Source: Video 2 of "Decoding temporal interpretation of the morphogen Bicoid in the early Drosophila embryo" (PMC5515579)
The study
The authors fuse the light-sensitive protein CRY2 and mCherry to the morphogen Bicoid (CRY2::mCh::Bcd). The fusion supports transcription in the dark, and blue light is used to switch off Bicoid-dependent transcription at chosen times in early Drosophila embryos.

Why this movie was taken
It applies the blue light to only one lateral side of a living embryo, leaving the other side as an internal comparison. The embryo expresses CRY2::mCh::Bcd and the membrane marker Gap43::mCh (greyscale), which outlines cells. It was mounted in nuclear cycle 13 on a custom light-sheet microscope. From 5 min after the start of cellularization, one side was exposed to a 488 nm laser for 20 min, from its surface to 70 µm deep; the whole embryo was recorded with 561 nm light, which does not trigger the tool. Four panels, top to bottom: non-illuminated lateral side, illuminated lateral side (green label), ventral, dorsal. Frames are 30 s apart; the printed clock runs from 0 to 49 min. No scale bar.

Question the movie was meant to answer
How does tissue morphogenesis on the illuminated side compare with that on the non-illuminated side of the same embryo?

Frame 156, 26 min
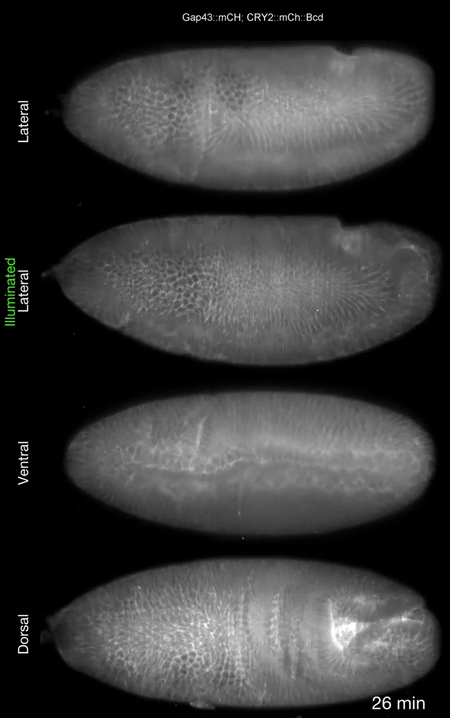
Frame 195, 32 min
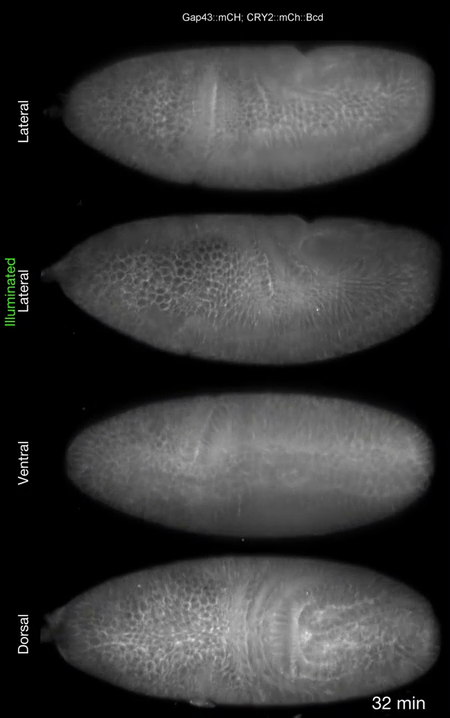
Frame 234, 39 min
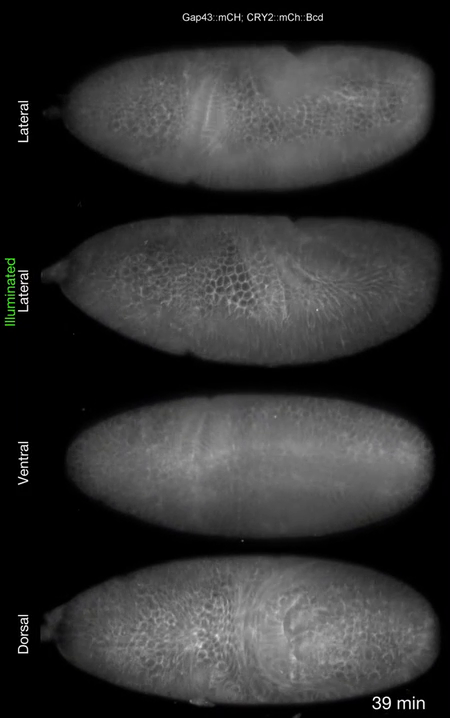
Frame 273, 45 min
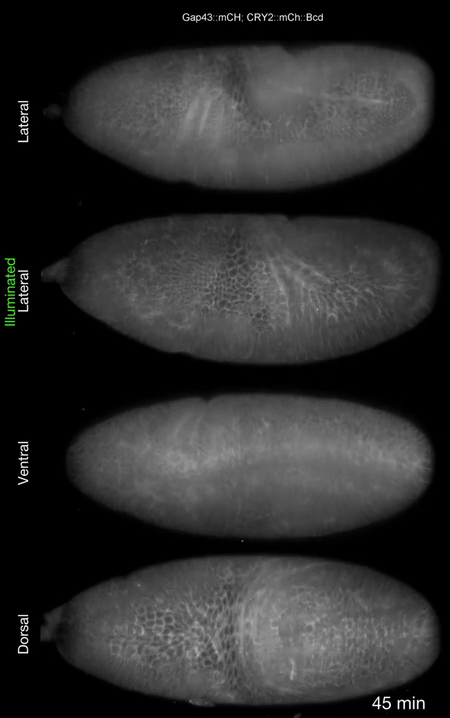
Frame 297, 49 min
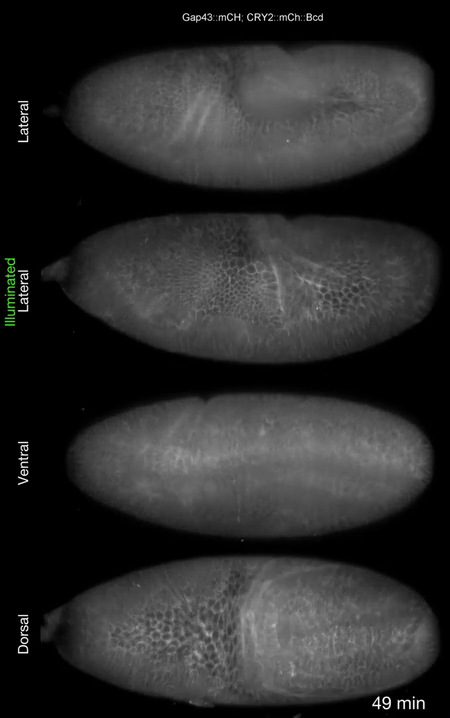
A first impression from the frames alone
Ectopic crease grows between two patches of enlarging cells and sharpens as the rear patch rounds up. Seen: a short crease appears at about 28 min on both flanks. Only the lit one grows, and it fans into ridges at 39-45 min. It becomes one sharp crease at 48-49 min, while stretched cells behind it turn into large rounded polygons and cells ahead of it have become small. Knowledge: ectopic folds beside mitotic domains are reported in embryos lacking a cephalic furrow (PMC12527948). Lower Bicoid is expected to shift the cephalic furrow forward, whereas this crease lies well behind the control furrow, so it is probably not a displaced cephalic furrow. Inference: germband compression may start the buckle, and rounding cells on each side in turn may reshape it. The new point is the match in time between rounding of the rear patch and resolution of the fan into one crease.

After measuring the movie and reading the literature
Furrowless flank enlarges a fold both sides start
In the one fly embryo shown, both sides start a small fold near mid-length at about the same time, but on the blue-lit side, which lacks a normal head furrow, the fold becomes longer and sharper and lasts to the end of the movie, in line with published buckling when that furrow is missing.

What cannot be settled comes first. This is one embryo, with one lit and one unlit flank. Depth, division block, germ-band block and a light-only control are all unavailable, and my test of whether the crease joins a dorsal fold was inconclusive.

When blue light silences Bicoid on one flank, that flank makes no normal cephalic furrow in the frames I viewed, and a persistent crease later stands near mid-length. The crease is real. It exceeds displaced-track controls by about frame 174-180, moves with the tissue, extends ventrally until about frame 252 and sharpens between frames 264 and 294. Cells behind it become rounder in the same interval (aspect ratio 1.49 to 1.32), but I could not show that they enlarge.

Two parts of the first description fail. The unlit flank makes a matching crease at nearly the same axial level, at least as early, which lengthens and lasts until about frame 240. The lit side differs in strength, ventral reach and persistence. And the fan does not resolve into the crease: the main crease can be followed throughout, and a ridge behind it remains at frame 297.

A start on both flanks argues against a wholly new fold. Published work offers the simplest account. Small folds near the furrow occur in 28 of 36 wild-type embryos, often behind it, and are larger when the furrow is missing (PMC12527948). One-sided optogenetic loss of the furrow causes late buckling on that side (PMC12527943). I infer that unrelieved compression enlarges and prolongs a fold both flanks begin. That cause is untested here, and this crease lies further back than the reported buckling.

Mitotic rounding is unlikely to have started the crease, because the enlarged cells were then about 50 pixels ahead and the adjacent patch peaked 50 or more frames later. It may contribute to the late sharpening, but a single overlap in time, while the germ band is still extending, cannot show it.

I also saw hints that trunk cells on the lit flank round later: texture peaks later in 3 of 3 trunk boxes, and at nearly the same time in the main head box. But the lag test was unspecific, with an anterior-head box giving the same lag and the box behind the furrow disagreeing. I treat it as a lead. Half-illuminated embryos without CRY2 would test it.

The source paper reports the furrow defect; I found no mention of the crease in the passages and figures examined. Its other video cannot test it. What remains is a new setting for a known kind of fold.

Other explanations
1. Rounding of the two patches in turn starts and sharpens the crease (first reader). For: sharpening (264-294) overlaps rear rounding (264-288); string loss suppresses ectopic folds in btd mutants (PMC12527948). Against: at onset (165-171) the enlarged cells lie at x<~210, ~50 px ahead, and the adjacent patch peaks at 222-246; during sharpening the front patch is shrinking. Untested: division block. As initiator ~10%; as contributor to late sharpening ~40%.
2. Later trunk division on the lit flank prolongs the crease. For: texture scale peaks at 195-198 in control and 264-297 lit in 3 of 3 trunk boxes, while the head box peaks at 189 and 192; cell-area curves for the patch behind the furrow also differ by ~11-12 min. Against: best lags of 84-90 frames sit near the edge of the searched range (90); the anterior-head box gives 84 too, so the method is not specific; the behind-furrow box gives 27 frames with r = 0.60 and a reversed peak order (234 vs 228); the lit crease itself enters the trunk boxes; patches may not be homologous. ~20%.
3. Displaced or delayed cephalic furrow. For: whole-flank light delays the furrow. Against: light shifts it forward, 64.4 to 70.4% EL; this crease is behind, and the control flank has both furrow and crease. ~5%.
4. Imaging artefact. Against: moves with tissue, unlike a fixed stripe; embryo outline stable to a few px. <3%.

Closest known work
Nearest: PMC12527943 (opened). Same: optogenetic loss of the cephalic furrow on one side gives late buckling there (Opto-DNRho1 n = 6-7 in legends); linked to mitosis and germ-band extension; a deeper anterior dorsal fold and a wrinkle-to-fold transition are discussed. Differs: Rho1 inhibition, fold at the head-trunk boundary. 
PMC12527948 (opened). Same: ectopic folds beside or between mitotic domains, larger without the furrow, small ones in 28/36 wild types. Differs: mutants rather than one-sided Bicoid inhibition.
PMC11321041 (not opened, title and abstract only): ectopic folding from junction misregulation; different cause and tissue.
What is left as new: only the setting, one embryo in which one-sided Bicoid inhibition is followed by persistence of a fold that began on both flanks; and an unverified overlap of its late sharpening with rounding of the rear patch.

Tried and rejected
Watershed area for rear enlargement: no clear change, overlay oversegmented. Texture timing: noisy, and the lag version hit the edge of its range and was unspecific, so the earlier 11-13 min delay is downgraded. Dorsal-lateral continuity: suggestive in the stitched image, not supported by peak positions, so downgraded. Unguided ridge search in strips jumps to cell borders in front of the crease in several frames. Control-flank boxes after ~250 are contaminated by smooth tissue and were not used. Literature searches for a light-induced division delay gave no direct match.

